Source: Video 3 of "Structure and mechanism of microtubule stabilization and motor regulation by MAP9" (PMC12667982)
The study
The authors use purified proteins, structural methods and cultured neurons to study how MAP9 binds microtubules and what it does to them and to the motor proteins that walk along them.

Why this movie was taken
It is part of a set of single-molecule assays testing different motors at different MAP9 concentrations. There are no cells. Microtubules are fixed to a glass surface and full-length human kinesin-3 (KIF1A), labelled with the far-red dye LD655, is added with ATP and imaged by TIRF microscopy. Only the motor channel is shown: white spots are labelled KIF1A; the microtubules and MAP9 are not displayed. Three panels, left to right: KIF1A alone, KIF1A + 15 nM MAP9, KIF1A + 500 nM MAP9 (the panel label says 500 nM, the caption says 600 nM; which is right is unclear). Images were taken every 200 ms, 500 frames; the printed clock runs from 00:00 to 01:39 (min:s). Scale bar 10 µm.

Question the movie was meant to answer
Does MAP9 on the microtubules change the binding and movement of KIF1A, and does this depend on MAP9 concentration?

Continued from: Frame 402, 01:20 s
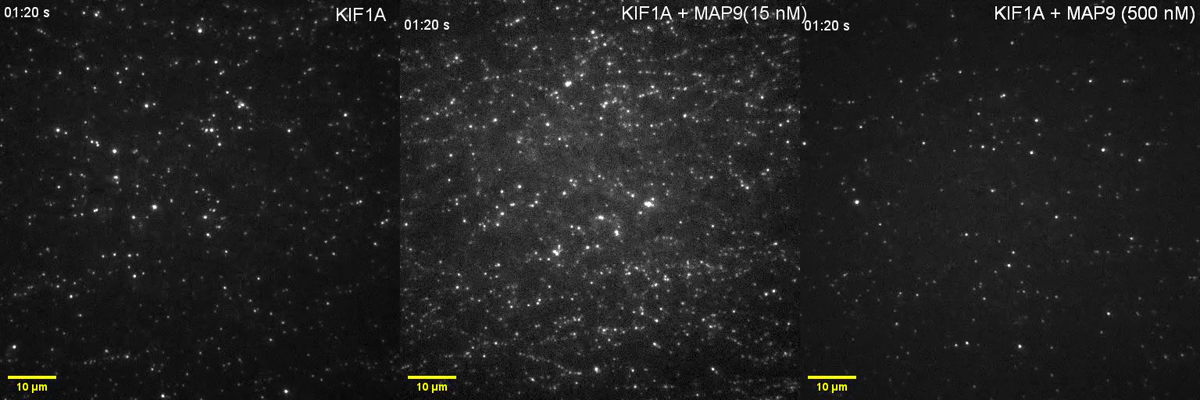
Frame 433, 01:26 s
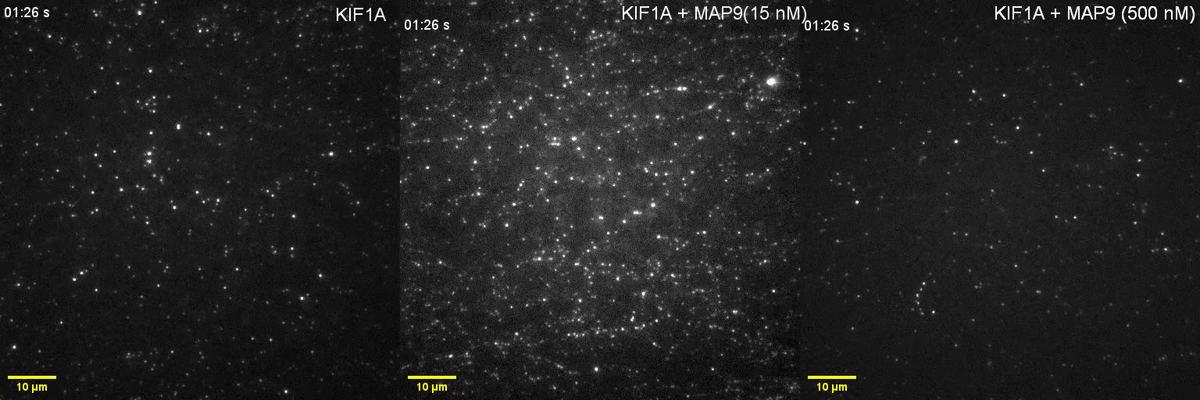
KIF1A keeps finding gaps on the lattice at high MAP9, although binding stays sparse overall. Short rows of motors appear at 01:21 and are gone within a second or two, then five or six motors line up by 01:26 along a curved track about 8 µm long, built up from a few spots at 01:24. Once there they hold their places, so these are stopped motors and not a stream of walkers. Such a line probably marks a stretch with less MAP9, or a filament drawn closer to the glass. One bright motor elsewhere holds its site for all six seconds. Walking continues on other filaments, with one motor covering nearly 5 µm at 0.9 µm/s.

With 15 nM MAP9, the central clump seen at 01:20 shrinks to a compact spot within a second and then dims without moving, so an aggregate shedding motors or bleaching fits better than walking. On two upper tracks, bright motors stop at fixed sites from about 01:24, probably stalled, while fainter motors pass nearby. A very bright aggregate builds at one site between 01:25 and 01:26, too abruptly for gathering walkers.

KIF1A alone keeps walking and turning over without build-up, one motor covering almost 8 µm at about 1.2 µm/s.

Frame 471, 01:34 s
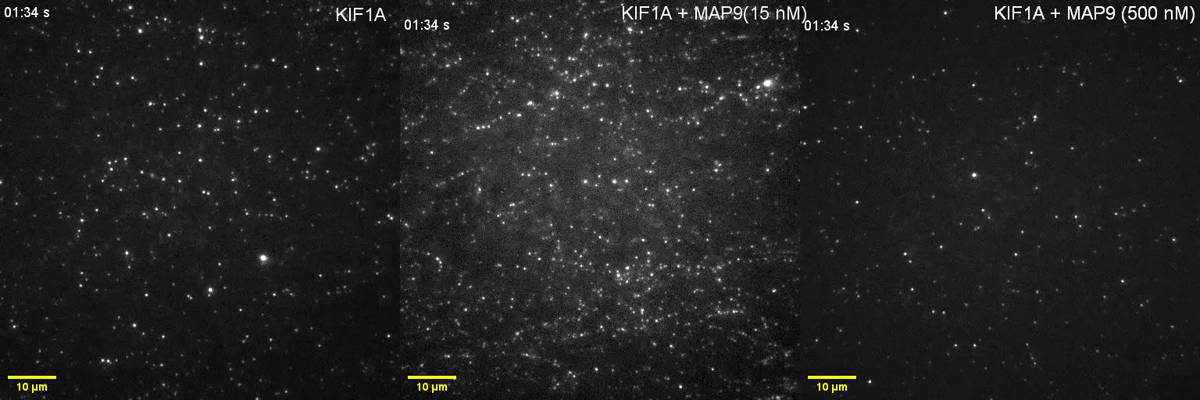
KIF1A keeps reusing the same tracks at 15 nM MAP9, with walkers passing motors that have stalled. A curved upper track, up to about 19 µm long, is partly lined at 01:27, fuller by 01:31 and still occupied at 01:34, as its motors land, walk and leave. On the row above, a bright motor holds its site for all eight seconds, while on a lower row another walks 10 µm at about 1.4 µm/s. The central region ends sparser as an oblique upper-left row fills, and the very bright aggregate from 01:26 stays put, so it is probably stuck.

With KIF1A alone, a very bright aggregate lands by 01:31 and within half a second hops almost 3 µm between one frame and the next, then stops. That is more than ten times kinesin-3 speed, so it let go and rebound, or a second aggregate replaced it; it did not walk. Ordinary motors there walk as before, at about 0.8 µm/s.

At high MAP9, the curved line of motors breaks up within about three seconds, so that accessible stretch did not seed lasting recruitment. One bright spot holds still from 01:31 and binding remains sparse, yet about eight motors walk, two of them for 6 µm.

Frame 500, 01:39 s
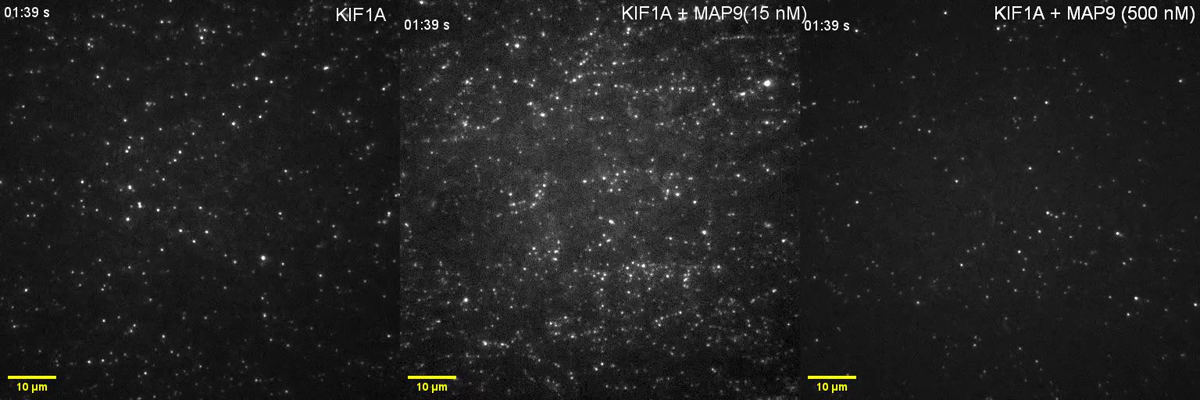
KIF1A walks, pauses and trades places on the lattice to the end, with neither jammed nor cleared tracks at 15 nM MAP9. A bright group about 5 µm long gathers on a central row at about 01:37 and soon disperses, while a steep curved line of motors nearby comes and goes almost as fast. A short left-central row stays in use throughout and is extended by a hooked line of motors at 01:39. About thirty motors walk in these last six seconds, one covering 6 µm at 1.6 µm/s, and as many do so with KIF1A alone. The lower crowd persists.

With KIF1A alone, the very bright aggregate that hopped stays fixed and loses about half its light by 01:39, so it is probably stuck and bleaching or losing motors.

At high MAP9, one bright motor leaves by 01:36 and another holds its site from 01:35. Binding stays sparse throughout and only about eight motors walk, one of them more than 5 µm at about 2 µm/s. A MAP9-crowded lattice thus seems to restrict how often KIF1A gets going more than how fast it goes, whereas 15 nM permits heavy traffic. Whether that low dose actively recruits KIF1A stays open, because microtubule density and display contrast are unmatched.

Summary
KIF1A, a kinesin-3, lands on microtubules, steps toward the plus end using ATP, pauses and detaches. MAP9 shares this lattice, so the motors' numbers and runs show how open it is.

At 00:00, KIF1A lined many tracks both alone and with 15 nM MAP9, but was sparse at the high dose. Followed frame by frame, many motors walk: over the movie about 530 runs longer than 1.5 µm alone, 620 with 15 nM MAP9 and 90 at the high dose, reaching 18, 15 and 10 µm. Motors sharing a filament almost always go the same way, as plus-end walking predicts. Most bound motors, though, stay still for seconds in all three conditions. At 15 nM, motors crowded a filament crossing by 00:55 and dispersed by 01:02, and whole tracks filled and emptied in about a second (01:06-01:10), but no lasting jam formed.

Bound motors thin with time alone (about 670 to 330 spots) and at high MAP9 (380 to 220), less at 15 nM (about 560 once the display settled, to 480).

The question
Largely answered for this one recording per condition. MAP9 changes KIF1A traffic in a dose-dependent way. At the high dose the field holds roughly half to two thirds as many spots as KIF1A alone, from start to end, but about six times fewer runs. Per length of filament that motors visibly used, runs are equally frequent alone and with 15 nM MAP9 (about 45 and 43 per 100 µm) and about three times rarer at the high dose (15). Of motors followed for two seconds or more, about 14, 13 and 5% moved over 1.5 µm. Speed hardly differs: motors in motion go at about 0.8, 1.0 and 0.8 µm/s. High MAP9 therefore mainly reduces how often KIF1A starts a run, not how fast it goes. The larger traffic at 15 nM goes with more visible filament, so it is no evidence for recruitment. Microtubules and MAP9 are unseen, and motors stuck to glass inflate the still fraction.

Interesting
1. KIF1A tolerates MAP9 better than kinesin-1 seems to. At the high dose some motors still walk 5-10 µm, pausing and passing obstacles (00:26-00:37), whereas in the study's companion movie kinesin-1 runs fall from about 230 to 57 to 7 per 50 s with 0, 40 and 80 nM MAP9. MAP9 may overlap the kinesin-1 footprint more, or kinesin-3 may make a helpful contact with it; doublecortin, another MAP, strengthens KIF1A binding in its ADP state [PMC3549492]. Moderate confidence in the difference, low in the cause. Test: both motors on the same microtubules with labelled MAP9, and KIF1A surface-loop mutants.

2. The thinning alone and at high MAP9 comes mostly from still motors, which fall by half or more while the longest-lived dim by about half in 45 s. Walkers dwindle by a similar share alone and at 15 nM, so low MAP9 does not clearly sustain traffic. Bleaching of stuck motors probably explains most of it. Moderate confidence. Test: vary laser power and include microtubule-free controls.

3. Whole tracks appear within a second at 15 nM. On one, a motor walked throughout, favouring landing and release; the other seemed to tilt, favouring a loose filament entering the TIRF field (01:06-01:10). Sure of the change, unsure of the cause. Test: image microtubules alongside the motor, with firmer anchoring.

